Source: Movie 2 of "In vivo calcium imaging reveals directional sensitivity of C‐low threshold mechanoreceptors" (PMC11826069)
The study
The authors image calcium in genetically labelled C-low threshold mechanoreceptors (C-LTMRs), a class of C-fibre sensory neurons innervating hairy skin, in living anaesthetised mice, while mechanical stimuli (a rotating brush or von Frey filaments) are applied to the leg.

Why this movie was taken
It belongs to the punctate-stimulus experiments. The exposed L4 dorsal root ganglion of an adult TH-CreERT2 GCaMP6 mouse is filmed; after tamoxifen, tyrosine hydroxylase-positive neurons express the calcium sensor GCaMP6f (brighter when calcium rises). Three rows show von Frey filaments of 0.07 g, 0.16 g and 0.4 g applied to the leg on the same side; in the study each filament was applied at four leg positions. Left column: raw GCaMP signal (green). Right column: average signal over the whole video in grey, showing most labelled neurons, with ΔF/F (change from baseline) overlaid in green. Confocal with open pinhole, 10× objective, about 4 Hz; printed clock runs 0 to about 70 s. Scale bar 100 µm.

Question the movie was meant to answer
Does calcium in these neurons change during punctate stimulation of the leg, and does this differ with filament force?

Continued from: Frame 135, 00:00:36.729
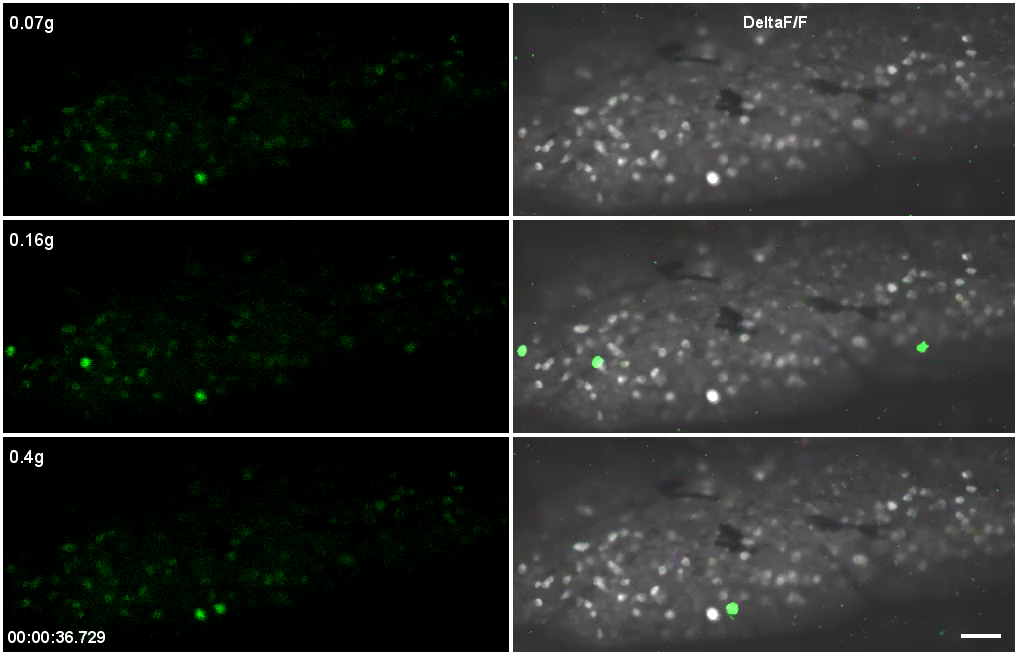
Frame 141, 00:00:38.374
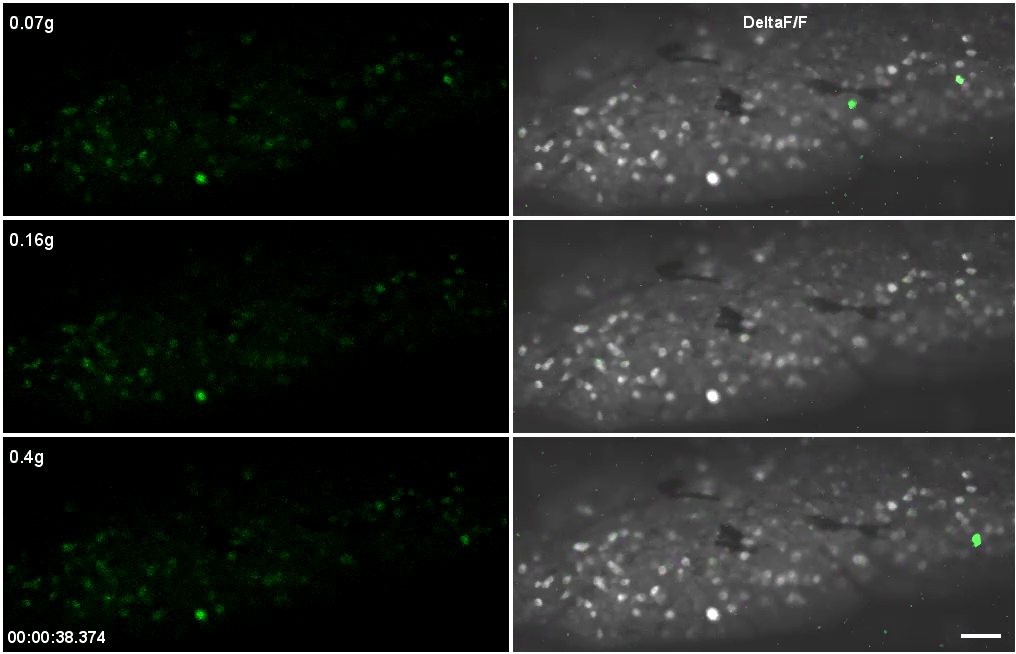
C-LTMR activity is passing from one set of neurons to another at each force. At 0.16 g, the three responders clear their calcium without firing visibly again. The far-left soma fades first, by 37.55 s, then the far-right one by 38.10 s, and the left-hand soma is almost at baseline by 38.37 s. Their staggered decline suggests that each cell fired a different number of spikes or that clearance rates vary.

At 0.4 g, the soma beside the constantly bright cell fades from about 37.5 s and is quiet by 38.37 s. Before that decline, a far-right soma begins loading at 37.00 s, reaches a full response by 37.55 s and holds it for over half a second, as repeated spiking could produce. The overlap may mean that filament movement within one contact reached a second receptive field, although spontaneous firing remains possible.

At 0.07 g, a right-hand soma starts responding at 38.10 s and strengthens, with brighter raw GCaMP6f; it gave a weaker signal at 0.16 g near 30.7 s. A second profile appears at 38.37 s beside a dark patch. Its raw signal rises about fivefold with no movement of the tissue around it, so it too is probably a firing neuron, recruited within 0.3 s of the first.

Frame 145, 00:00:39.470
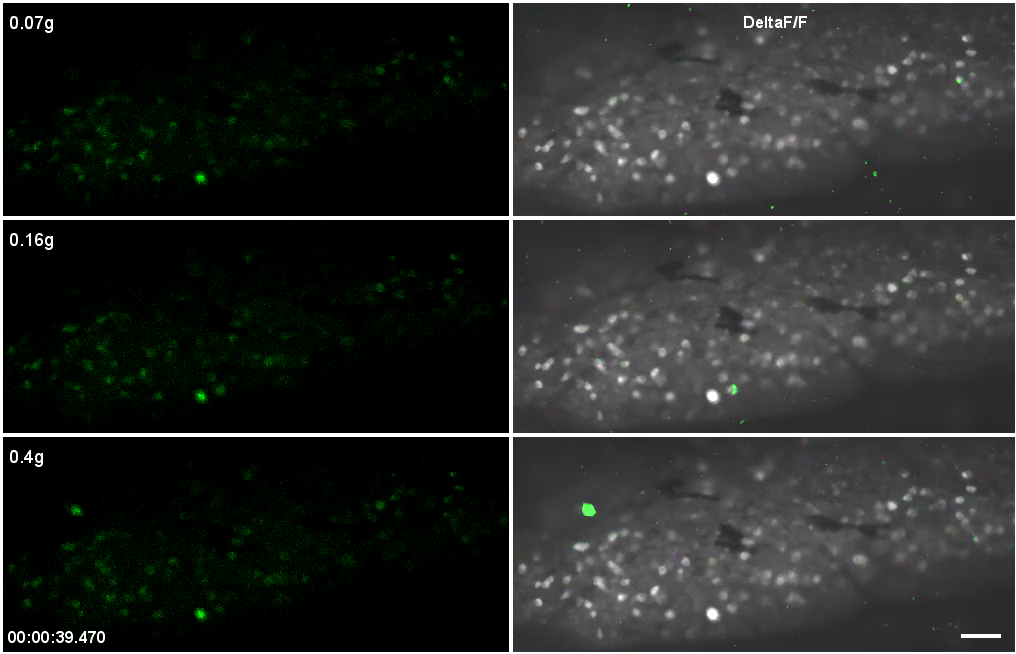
C-LTMR activity keeps passing between neurons, with a new cell recruited at each of the two higher forces. At 0.16 g, a soma beside the constantly bright one loads with calcium abruptly by 38.92 s, with brighter raw GCaMP6f, and is waning by 39.47 s. Its position matches the cell that fired at 0.4 g near 35.9 s, so both filaments probably reached the same receptive field, and the steady neighbour argues against a local tissue shift.

At 0.4 g, the far-right soma clears its calcium by 39.20 s as a neuron outside the main cluster starts firing. This neuron is dim in the average image, so a low baseline may exaggerate its ΔF/F, but its raw signal also rises clearly. Filament movement could explain the handover, as could spontaneous firing.

At 0.07 g, the dark-patch profile holds for about half a second, then fades by 39.47 s, while the right-hand soma shrinks to a remnant. Their onsets within 0.3 s and overlapping transients suggest a shared drive, probably one contact across two overlapping receptive fields.

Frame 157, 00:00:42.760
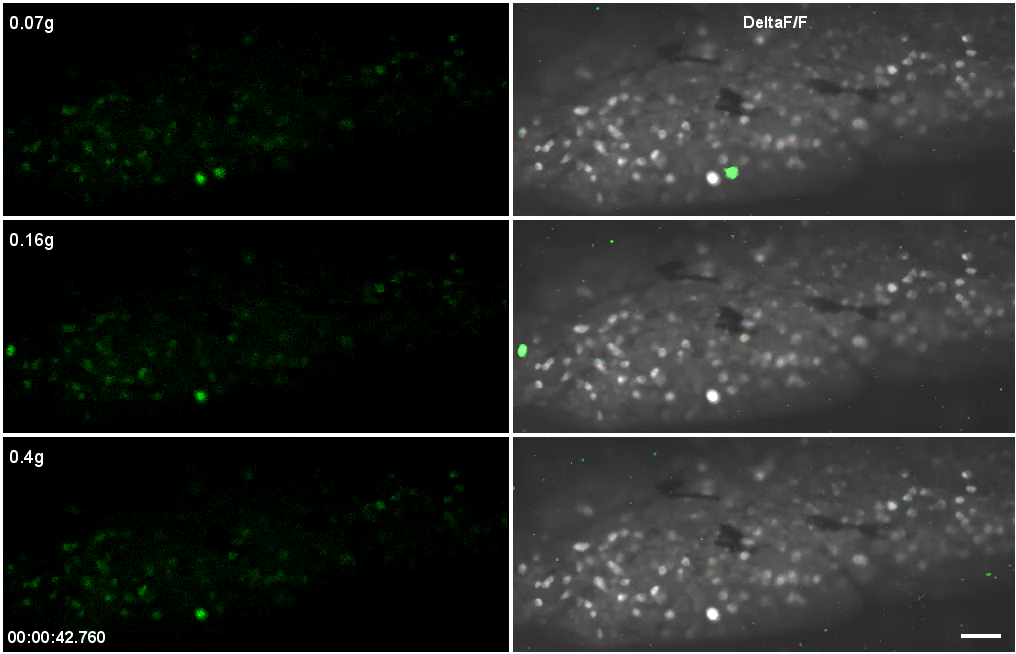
Two C-LTMRs have now loaded their somata with calcium in all three recordings. At 0.07 g, the neuron beside the constantly bright soma is silent at 42.21 s and strongly active by 42.76 s, also in raw GCaMP6f. It fired at 0.16 g near 38.9 s and at 0.4 g near 35.9 s. The second is a left-hand soma that fires at 0.4 g from 40.02 s, after 0.07 g near 32.3 s and 0.16 g near 36.7 s. If touch drove these responses, 0.07 g is already above both cells' thresholds, and different contact timing could explain the order.

At 0.4 g, that left-hand soma and a dim soma at the right margin start within one frame of each other, while the neuron outside the main cluster is still active. The same left-hand and right-margin pair fired together at 0.16 g near 36.7 s although they lie about 0.8 mm apart, so a shared skin patch is more likely than coincident spontaneous firing. The right-margin signal is nearly gone by 41.12 s, the left soma by 41.66 s, and the outlying neuron last, leaving only a trace at 42.21 s. Staggered recovery probably reflects different spike numbers or clearance.

At 0.16 g, the population rests for about three seconds before the far-left soma that was active near 36.7 s fires again by 42.76 s.

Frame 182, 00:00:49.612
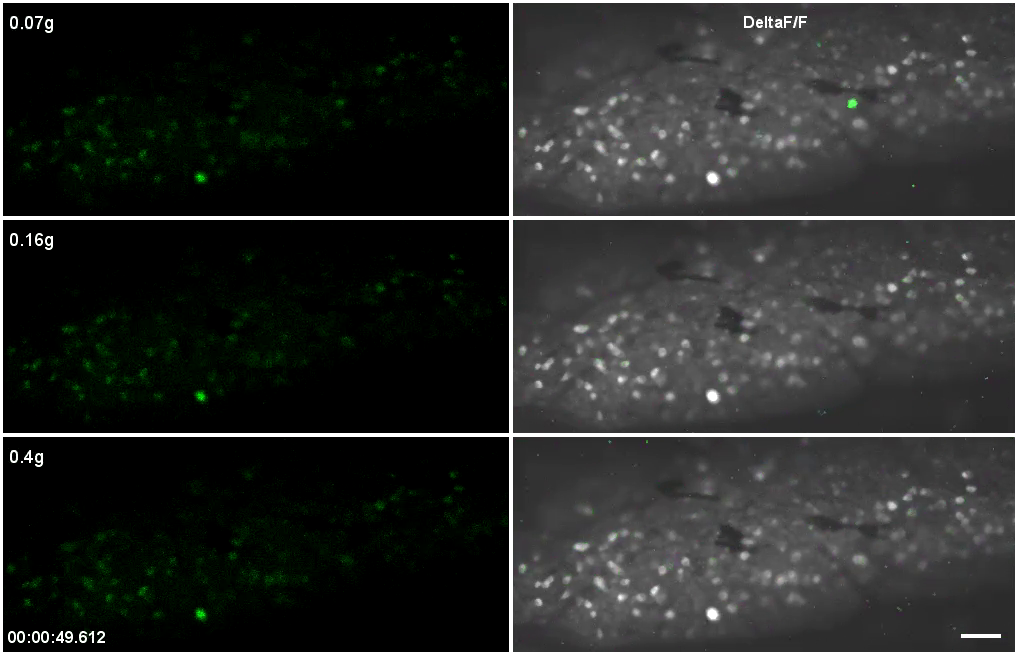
Most C-LTMRs are now at rest, and the few that fire do so one at a time. At 0.07 g, the soma beside the constantly bright cell keeps loading with calcium until about 43.86 s, shrinks to a smaller signal by 44.95 s and is quiet by 46.05 s. Several spikes or a sustained burst probably prolonged this transient. Another left-hand soma then fires from 46.3 to 47.1 s, its raw signal more than tripling, so activity passes to a new receptive field as the first cell recovers. After two quiet seconds, the profile beside a dark patch responds from 49.06 s, at the position that fired at 0.07 g near 38.4 s. Its recurrence makes it a neuron whose receptive field this filament probably reached twice.

At 0.16 g, the far-left soma recovers within about 1.1 s, and no neuron responds clearly afterwards. The same soma signals at 0.4 g, weakly at 46.05 s and strongly at 48.52 s, with only a faint trace by 49.61 s. It also fired at 0.07 g near 27 s, so it becomes another neuron active in all three recordings. The two rises could reflect repeated deformation, though spontaneous firing remains possible. The sparse activity here does not increase simply with force.

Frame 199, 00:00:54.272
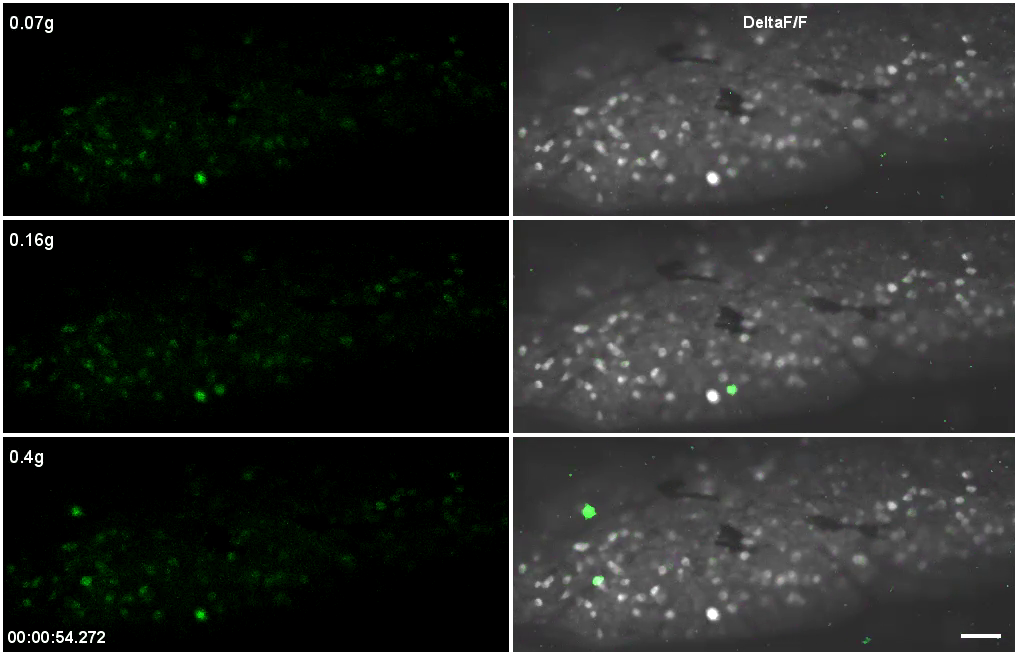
Two C-LTMRs at 0.4 g now fire together twice within about two seconds. The neuron outside the main cluster and a left-hand soma both signal at 52.08 s, the former weakly. The left-hand soma is quiet by 52.63 s and both by 53.45 s, then both load strongly by 54.27 s, also in raw GCaMP6f. Paired recurrence favours a common drive, such as contact followed by filament movement or renewed pressure, over independent spontaneous firing. They are probably the pair that overlapped near 40 s; the larger second transient suggests more spikes.

At 0.16 g, a far-right soma peaks near 52.63 s and recovers by 54.27 s, when the neuron beside the constantly bright soma fires. That neuron also responded near 38.9 s in this recording, so it can be recruited again after full recovery, though spontaneous firing remains possible.

At 0.07 g, the right-hand soma is quiet by 50.43 s, consistent with few spikes, and no neuron follows.

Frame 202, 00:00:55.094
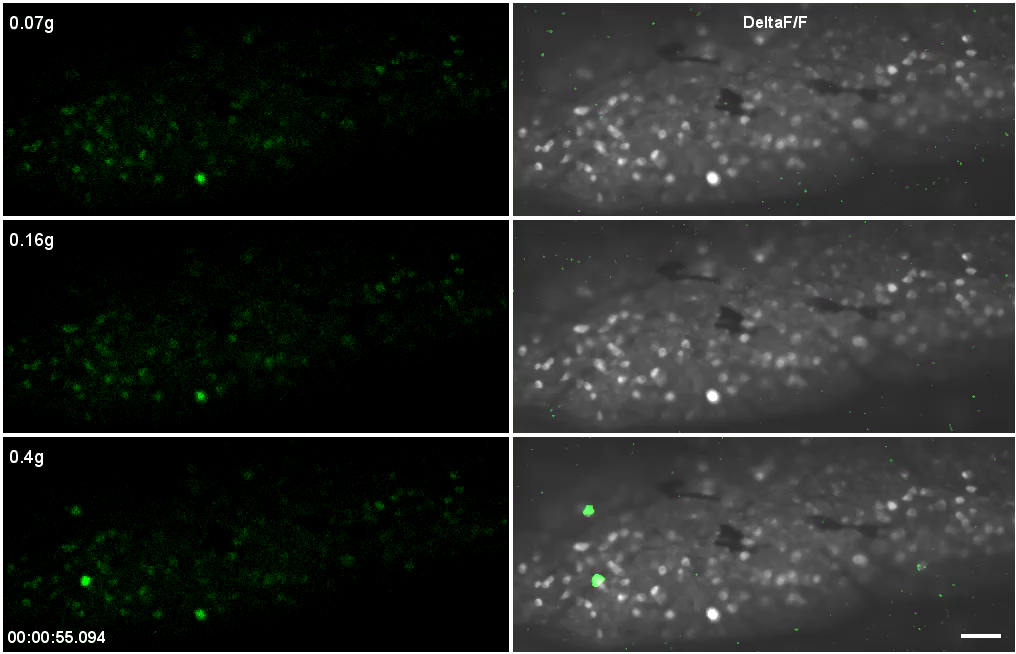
At 0.4 g, the paired C-LTMRs now diverge: the left-hand soma is still gaining calcium while the neuron outside the main cluster has begun to clear it. The left-hand soma's ΔF/F signal spreads across the cell by 54.82 s and holds at 55.09 s, with raw GCaMP6f clearly brighter than at 54.27 s. The outlying neuron's raw signal dims and its overlay contracts over the same period. A dim soma at the right margin joins weakly from 54.55 s, so the three cells that were active together near 40 s are co-active again. Return of the same widely spaced set points to a repeated contact at one skin site more than to independent spontaneous firing. The left-hand neuron probably fired longer because its ending stayed deformed or adapted more slowly. Different clearance rates could explain the outlying cell's earlier decline, but the other's continued rise points to further calcium entry.

At 0.16 g, the soma beside the constantly bright cell shrinks to a remnant by 54.82 s and loses its ΔF/F signal by 55.09 s, so it probably fired only a few spikes. The steady neighbour again argues against tissue shift. At 0.07 g, the neurons remain silent.

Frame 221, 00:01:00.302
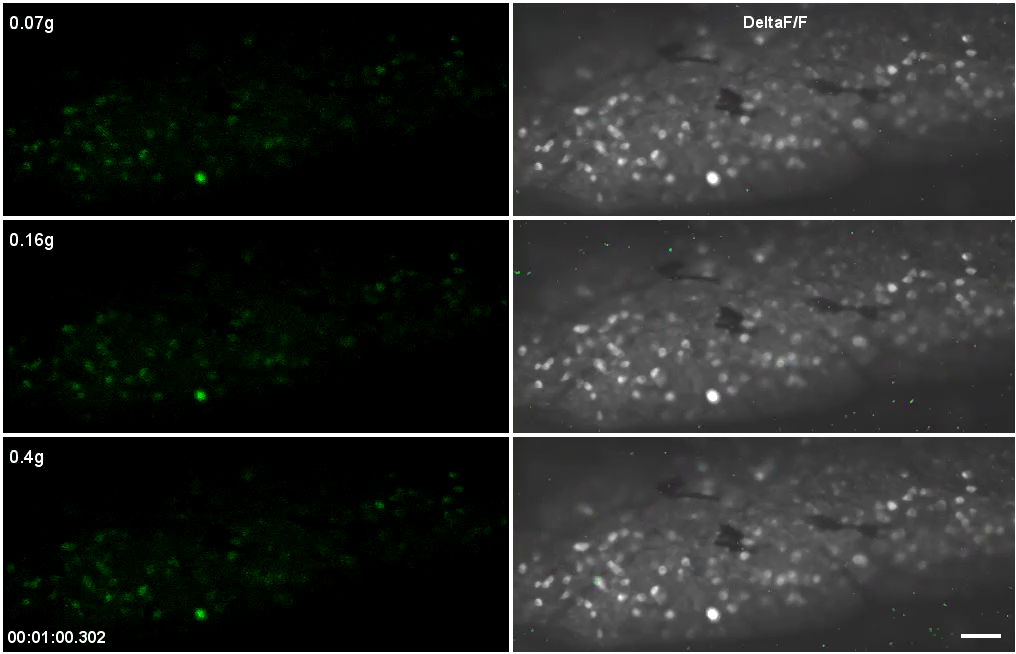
The C-LTMRs return to rest at all three forces, but the outlying neuron at 0.4 g first fires once more, alone. Both members of the pair lose most of their signal by 56.74 s. The outlying neuron then regains a full-cell ΔF/F signal by 57.56 s, with a modest rise in raw GCaMP6f, and is near baseline by 58.66 s. Its partner keeps only a faint, shrinking trace, probably residual calcium still being cleared. This solo transient weakens the case for a drive always shared by the pair: renewed deformation may have reached only one receptive field, or the outlying neuron may fire spontaneously.

At 0.16 g, a soma near the middle of the ganglion is loaded by 55.92 s, also in raw GCaMP6f, remains active at 56.74 s and loses its overlay by 57.56 s, consistent with a brief spike burst. At 0.07 g the neurons stay silent. The shared quiet from about 58.7 s suggests low ongoing firing, although occasional single spikes could be missed.

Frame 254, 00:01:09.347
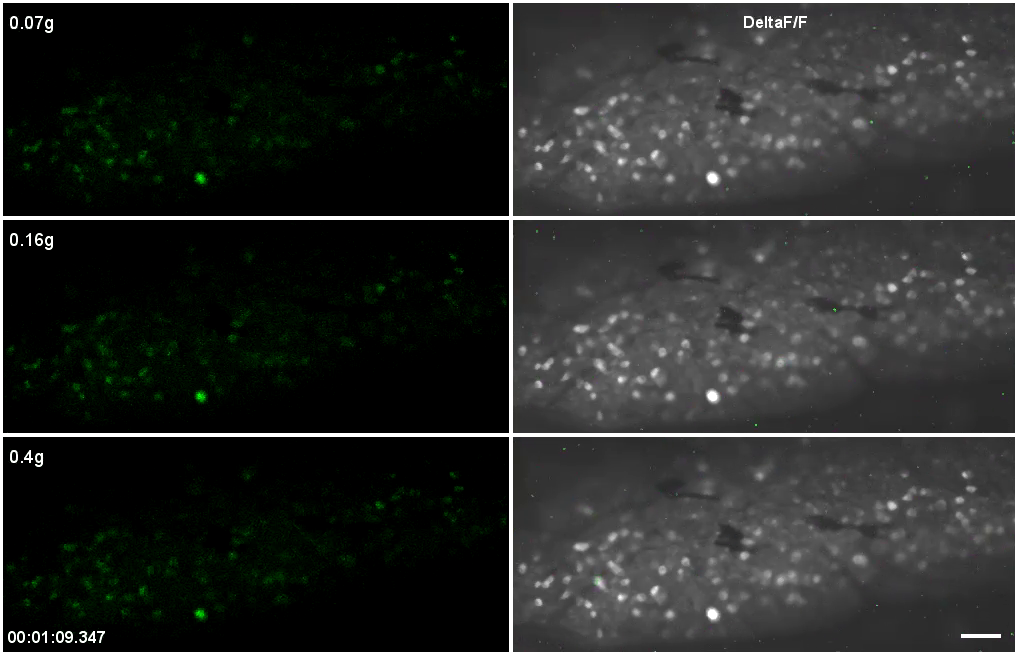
The C-LTMRs stay at rest at all three forces for the final nine seconds: no soma gains a new cell-sized ΔF/F response, and raw GCaMP6f changes only by frame-to-frame flicker. Such sustained quiet, like that before the first responses, suggests low ongoing firing. In the study's brush movie of this same ganglion, sampled cells active here light up during strokes and fall silent between them. The earlier transients were therefore probably mostly touch-driven, although contact is unmarked and single spikes could be missed.

At 0.4 g, a left-hand soma seems to keep a faint trace, but its raw GCaMP6f is back at its starting level, so its calcium has been cleared and the trace is only a leftover of video compression.

Across the movie, all three filaments were accompanied by calcium transients, in about 10 distinct sites at 0.07 g, about 19 at 0.16 g and about 25 at 0.4 g. Greater force probably recruits more C-LTMRs, but differences in placement and timing prevent a firm force comparison from these single recordings.

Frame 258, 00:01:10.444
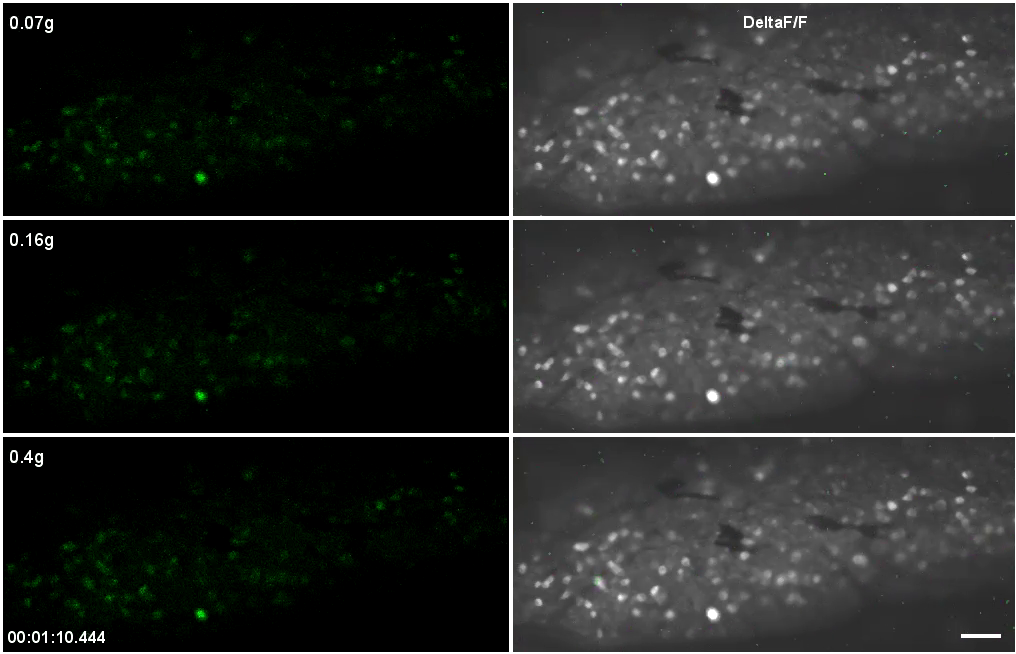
The C-LTMRs stay at rest for this last second at all three forces: no soma gains a cell-sized ΔF/F signal, and raw GCaMP6f only flickers from frame to frame. The neurons that responded earlier are back near baseline, including the left-hand soma at 0.4 g, so their calcium pumps and stores have kept up with the load and the probably touch-evoked activity left no lasting rise that this sensor can resolve. Occasional single spikes could still be missed.

The constantly bright soma is also unchanged. Having stayed steady while its neighbour fired at each force, it showed no sign of responding to these contacts. It also stays flat during brushing in the study's other movie of this ganglion, which drives many cells around it, so a missed receptive field is an unlikely reason. It may be an unhealthy or overloaded cell, or a labelled neuron that is not a C-LTMR with a receptive field here; high sensor expression or resting calcium could explain its brightness, and a near-saturated sensor could hide small responses.

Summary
C-LTMRs carry gentle touch from hairy skin. From other work, they form lanceolate endings at hair follicles (PMC3930909) and keep firing during steady indentation (PMC11753759); spikes reach the ganglion and let calcium into the soma, where GCaMP6f reports it. The population was quiet at first. At 0.4 g, several scattered somata responded by 16.4 s, a second set by 26.9 s (five prominent sites at 27.7 s), and a third of three cells at 29–31 s, two of which fired again at 33–35 s. Smaller responses followed from 36 to 58 s. At 0.16 g, activity began by 22.8 s, shared cells with 0.4 g at 27.7 s, and included three somata at 36.7 s. At 0.07 g, a small profile responded at 15–18 s, three somata together at 20.6 s, then one or two cells at a time until 50 s. Individual transients usually lasted one to three seconds, then calcium was cleared. Activity passed between cells, probably as the filament reached different receptive fields. All three recordings were quiet from about 58.7 s to the end.

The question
The movie answers partly. Calcium clearly rises in individual labelled neurons in all three recordings, with raw GCaMP6f brightening under the ΔF/F signal. Contact is unmarked, so no single transient can be tied to touch, but the quiet at both ends of the recordings, the return of the same groups of cells, and the same cells' responses to strokes in the brush movie of this ganglion make touch the likely cause. For force, about 10 sites responded at 0.07 g, 19 at 0.16 g and 25 at 0.4 g, so stronger filaments probably recruit more cells. The order is not fixed at any moment: 36.7 s shows three cells at 0.16 g and one at 0.4 g, and the recordings are not aligned to contact. Cells shared between forces do not brighten consistently more at higher force. One recording per force cannot separate force from placement and timing.

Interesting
1. Cells responding together are scattered across the ganglion, up to about 1 mm apart (0.4 g, 27.7 s). Neurons serving neighbouring skin may not be neighbours in the ganglion. Moderately sure of the scatter, less of the meaning, since contact sites are unknown. Mapping each receptive field with marked contacts, then comparing skin and soma distances, would test it.

2. At least three somata and the small dark-patch profile responded in all three recordings: the far-left soma (27, 36.5 and 48.5 s at 0.07, 0.16 and 0.4 g), a left-hand soma (32.3, 36.7 and 40 s) and the cell beside the constantly bright one. Some C-LTMRs may have thresholds below 0.07 g (about 0.7 mN). In other work mouse C-LTMRs were identified by thresholds below 5.8 mN (PMC9586547), so all three filaments are in their range. Fairly sure of cell identity, less of touch as the cause. Repeated, randomised forces at one spot, with no-contact trials, would test this.

3. Sets of cells recur. A left-hand and a right-margin soma about 0.8 mm apart fired together at 0.16 g (36.7 s) and at 0.4 g (40 and 54.6 s), joined at 0.4 g by an outlying neuron that also fired alone near 57.6 s. Overlapping receptive fields are the likely link; repeated deformation could explain the re-firing. Moderate confidence in the recurrence, low in its trigger. Force-logged indentation with simultaneous spike recording would test it.

